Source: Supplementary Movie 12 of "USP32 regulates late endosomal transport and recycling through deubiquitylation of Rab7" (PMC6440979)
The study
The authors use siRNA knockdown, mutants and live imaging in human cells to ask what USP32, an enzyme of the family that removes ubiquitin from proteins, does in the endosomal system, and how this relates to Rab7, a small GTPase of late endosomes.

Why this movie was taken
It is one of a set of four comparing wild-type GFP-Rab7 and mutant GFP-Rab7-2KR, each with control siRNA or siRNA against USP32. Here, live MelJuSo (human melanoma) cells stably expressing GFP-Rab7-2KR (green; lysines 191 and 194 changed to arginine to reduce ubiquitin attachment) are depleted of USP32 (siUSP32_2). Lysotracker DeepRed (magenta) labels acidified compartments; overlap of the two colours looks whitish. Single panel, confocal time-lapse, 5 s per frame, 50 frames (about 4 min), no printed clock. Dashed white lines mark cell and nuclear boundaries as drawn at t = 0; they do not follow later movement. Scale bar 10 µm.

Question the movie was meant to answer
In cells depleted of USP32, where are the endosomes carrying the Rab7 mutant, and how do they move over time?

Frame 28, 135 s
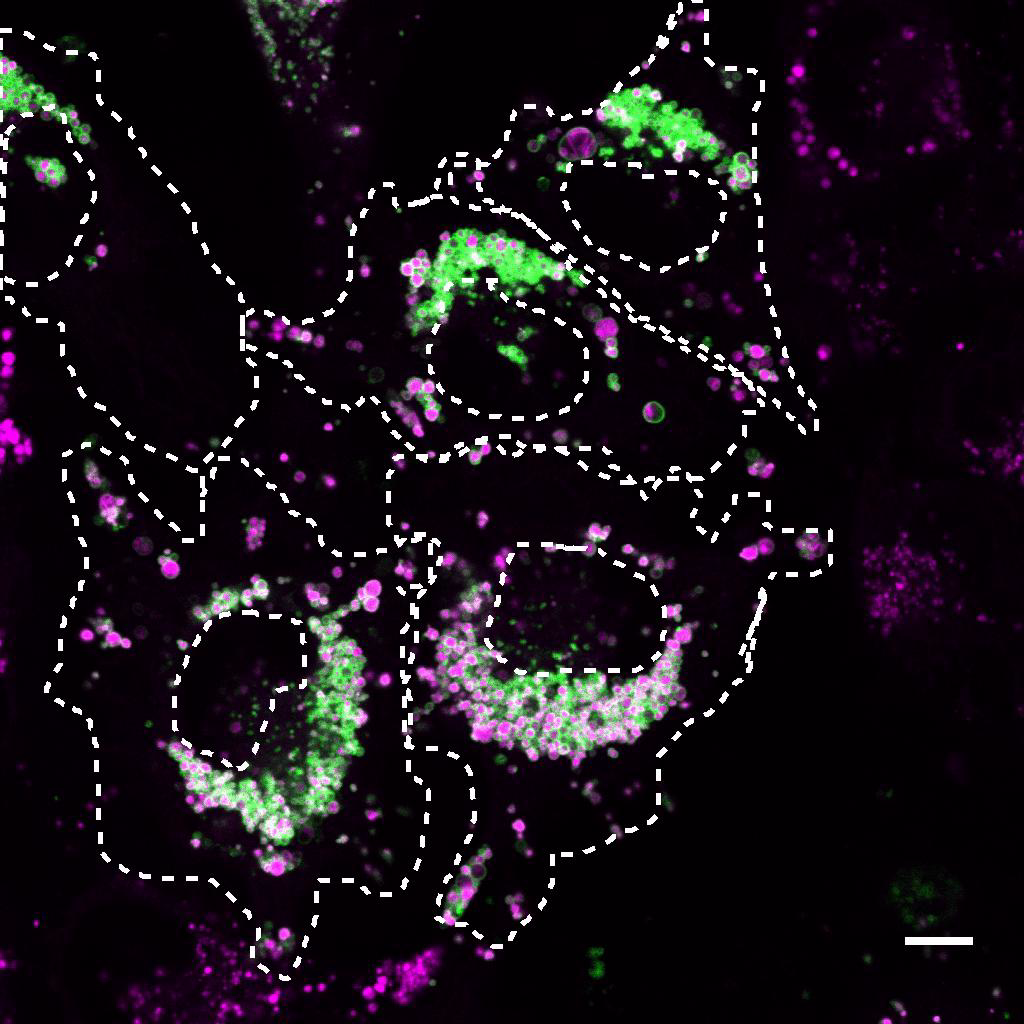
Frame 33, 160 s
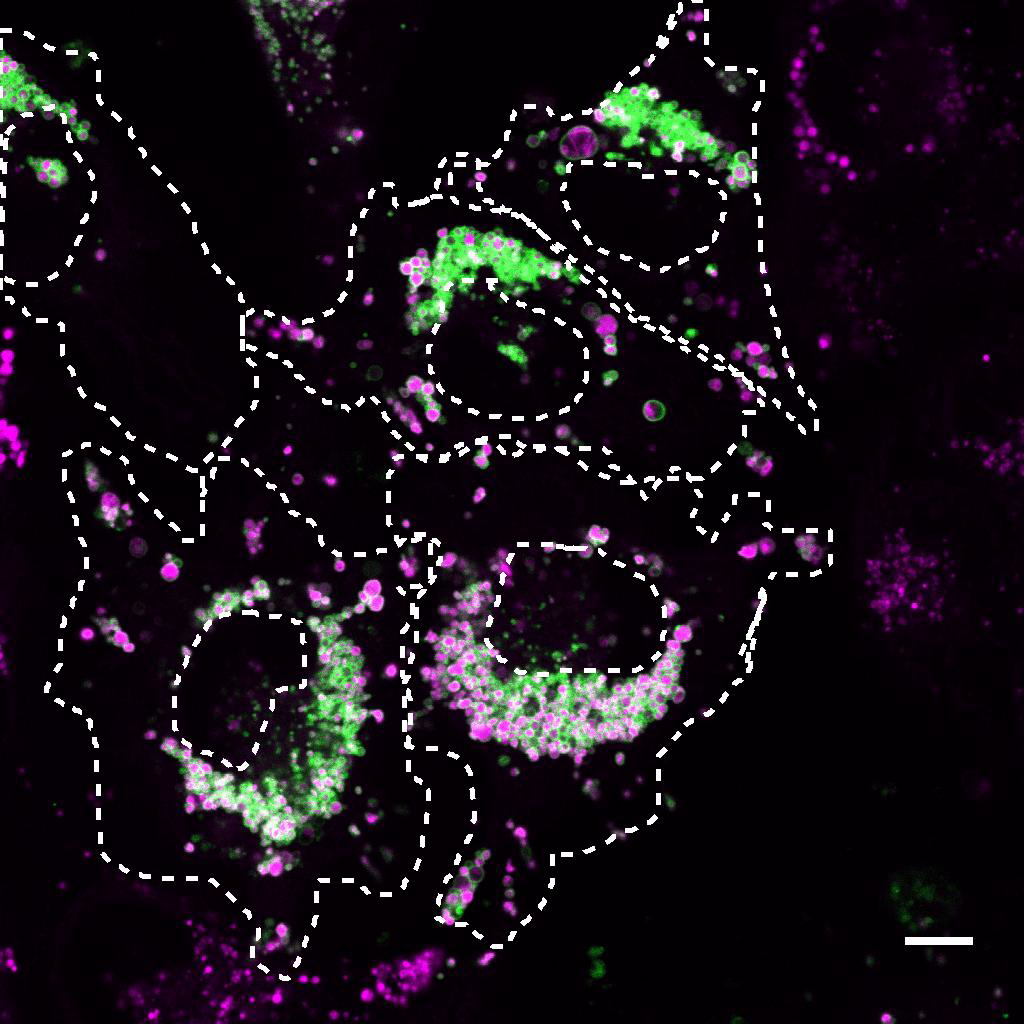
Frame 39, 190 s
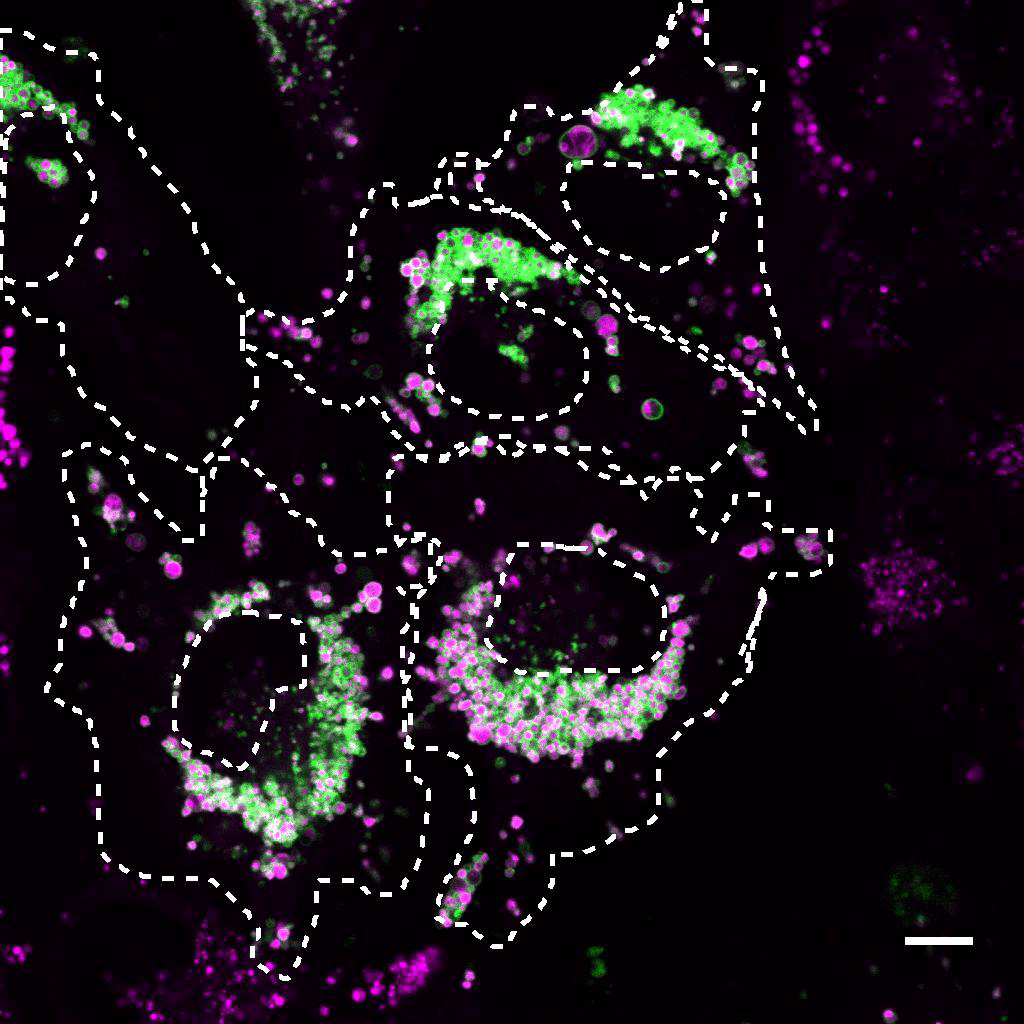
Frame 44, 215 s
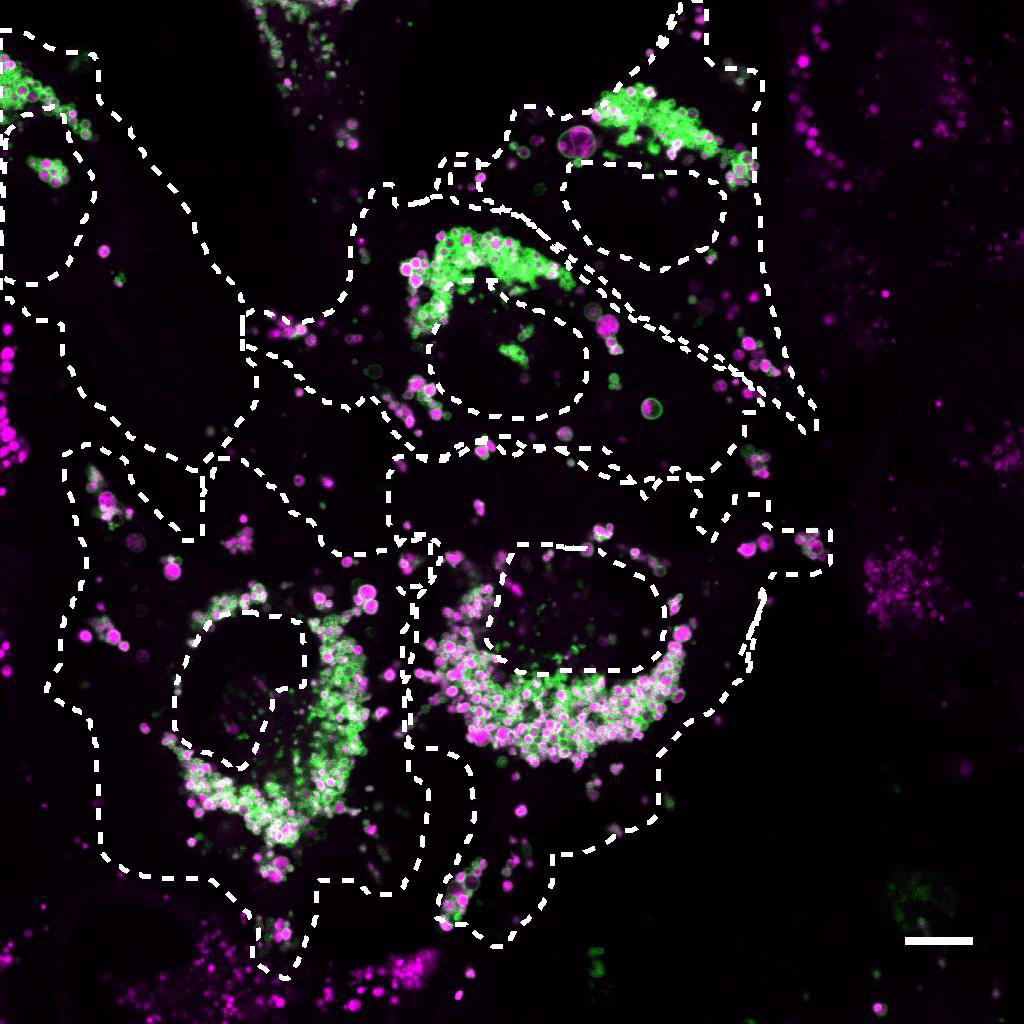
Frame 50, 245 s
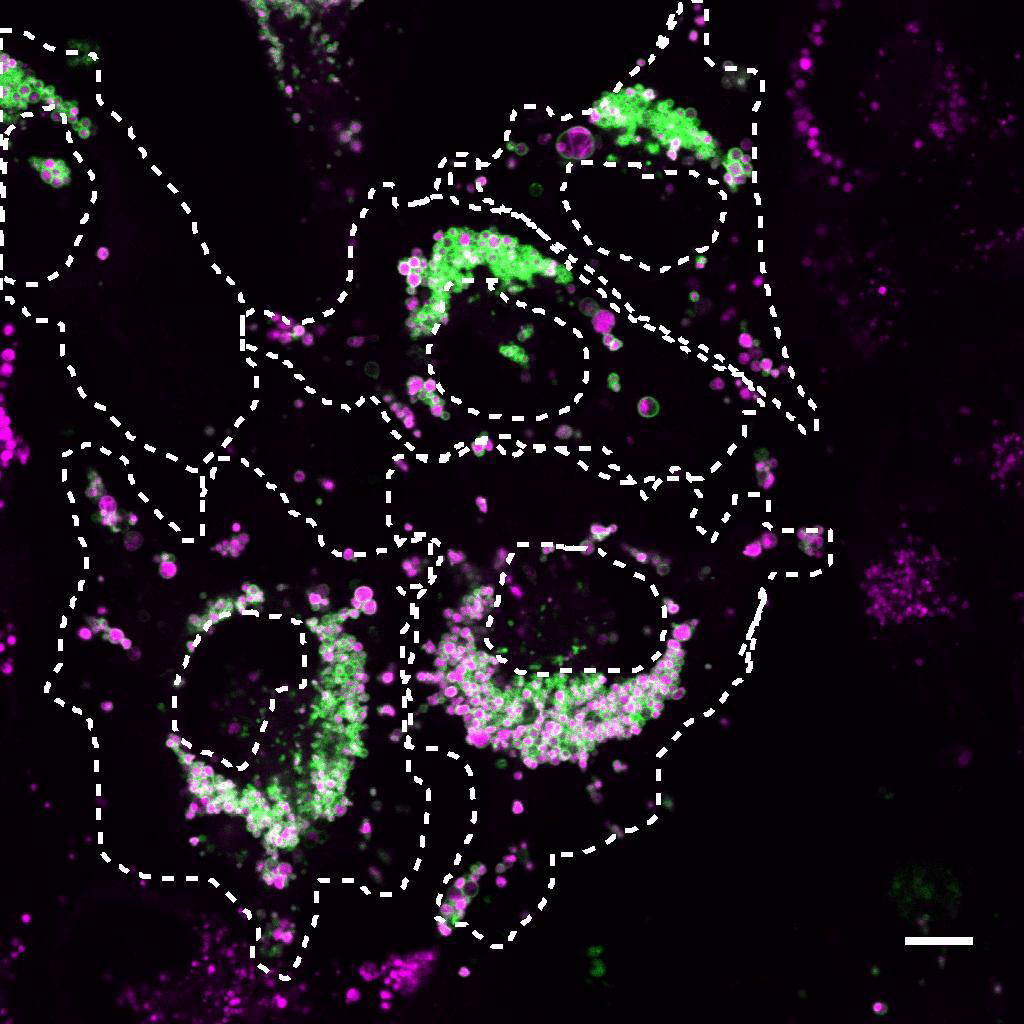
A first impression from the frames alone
Small Rab7-2KR structures line up in straight, persistent rows that may be tubules. Seen: thin straight rows or streaks of Rab7-2KR with almost no Lysotracker become clear from about 135-160 s and remain visible to the end, longer than expected for vesicles merely passing along a track. Inference: they could be vesicles parked on a microtubule, or Rab7-coated tubules such as recycling or lysosome-reformation tubules. The second would be relevant because Rab7 also recruits the recycling coat retromer.

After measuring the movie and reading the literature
Rows of Rab7 dots are mostly separate vesicles
In one cell, the straight rows beside the nucleus are mainly separate, nearly motionless vesicles, and much of the impression of a row comes from two bright ones that become stacked; nothing shows a membrane tubule or a filament holding them.

The tests that would settle this cannot be run here: there is no microtubule, filament or retromer marker, and frames are 5 s apart. One control also went partly against my reading, as stated below. Everything concerns one zone in one cell.

The first reader saw straight, lasting rows of small Rab7-2KR structures appear between the nucleus and the packed late endosomes, and suggested parked vesicles or Rab7 tubules. Something does change: a vertical grain appears near frames 31-33 and stays (coherence 0.09 early, 0.42 late). Drift and the compression grid do not explain it.

The description needs correcting. Of ten long-lived puncta in the zone late in the movie, six were already present before frame 28 and four arrived at frame 28 or later. They move about one pixel (0.15 µm) per 5 s. Much of the grain comes from two bright objects that become stacked near frame 33: random dots plus one such pair simulate 0.47. But masking bright objects still leaves a rise from 0.14 to 0.24, turning towards vertical, and puncta are locally elongated in frames 31-40. So a weak residual alignment may be real. All-spot collinearity exceeds chance in 2 of 18 late frames at one tolerance and in 0 of 18 at two others; that test misses most rows of five or fewer. Motion is not mainly along the row. The brightest member has clear Lysotracker signal, so the Lysotracker-poor description fits only fainter puncta.

Real tubules provide a comparison. In Movie 16, same mutant and knockdown, they are smooth and attached to endosomes and stay nearly continuous when degraded to this pixel size. The faint rows break into separate dots. Only the touching bright pair could hide a neck or bud.

Static grain of this strength is ordinary: 6 of 56 windows here and 21 of 215 in the three companion movies. A comparable rise during a movie is rare, 6 of 271, and occurs in wild-type Rab7 cells, with (5) and without (1) USP32 depletion. This does not test a condition effect.

I favour separate, nearly stationary perinuclear late endosomes, two of which become stacked (about 75%), with a shared filament at about 18%. The source paper already maps slow perinuclear vesicles in this condition (Fig. 6) and counts unresolved Rab7-2KR tubules (Fig. 8b); an immobile perinuclear cloud was described earlier (PMC4930482). Rows are not mentioned in what I read. What is left as new is a short file in one cell, unproven and of low priority.

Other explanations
Vesicles parked on one unlabelled filament, about 18%. For: small residual grain turning vertical, local elongation, 4 of 10 late tracks arriving at frame 28 or later. Against: motion is not preferentially along the row (0.69 against 0.54 px per step late, 0.72 against 0.60 early; 1 of 9 late tracks strongly along it); collinearity near chance. Rows of five or fewer could be missed.
Rab7-coated tubule, about 5%. For: such tubules are documented in this condition. Against: Movie 16 tubules degraded to this pixel size keep valleys at 0.62-0.86 of peaks (three frames, one movie) while faint rows fall to 0.02-0.6. The bright pair (0.5-0.93) overlaps the tubule range: a bud or short neck is not excluded.
Imaging artefact, about 2%: no drift, no grid lock, no global elongation. A local focus change is not excluded.

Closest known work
PMC6440979 (source; passages, figures and supplements opened): same cells and condition; slow perinuclear endosomes and unresolved Rab7-2KR tubules. Differs: those tubules are continuous and attached to endosomes; rows not described.
PMC4930482 (nearest other paper opened, passages): same cell line; relatively immobile perinuclear endosome cloud held by the ER protein RNF26. Differs: no Rab7-2KR or USP32; no rows in the passages read.
PMC8316374 (abstract only): SNX19 tethers endolysosomes to ER, reducing motility.
PMC10505911 (abstract only): vimentin and RNF26 retain perinuclear endolysosomes.
Left as new: only the unproven possibility of a short aligned file in one cell.

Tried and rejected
Drift, compression grid and global blur: rejected. Continuous tubule for the faint rows: rejected, not for the touching bright pair. Ordered array by collinearity: not supported, low power for five or fewer. Motion along a filament: not found. My own earlier claim that the bright pair explains all the added grain: withdrawn, a small part remains when it is masked. Condition specificity: cannot be tested with these windows. Neighbouring cell's inner rim: scattered persistent puncta by eye, no count. Literature searches found no direct match for rows.

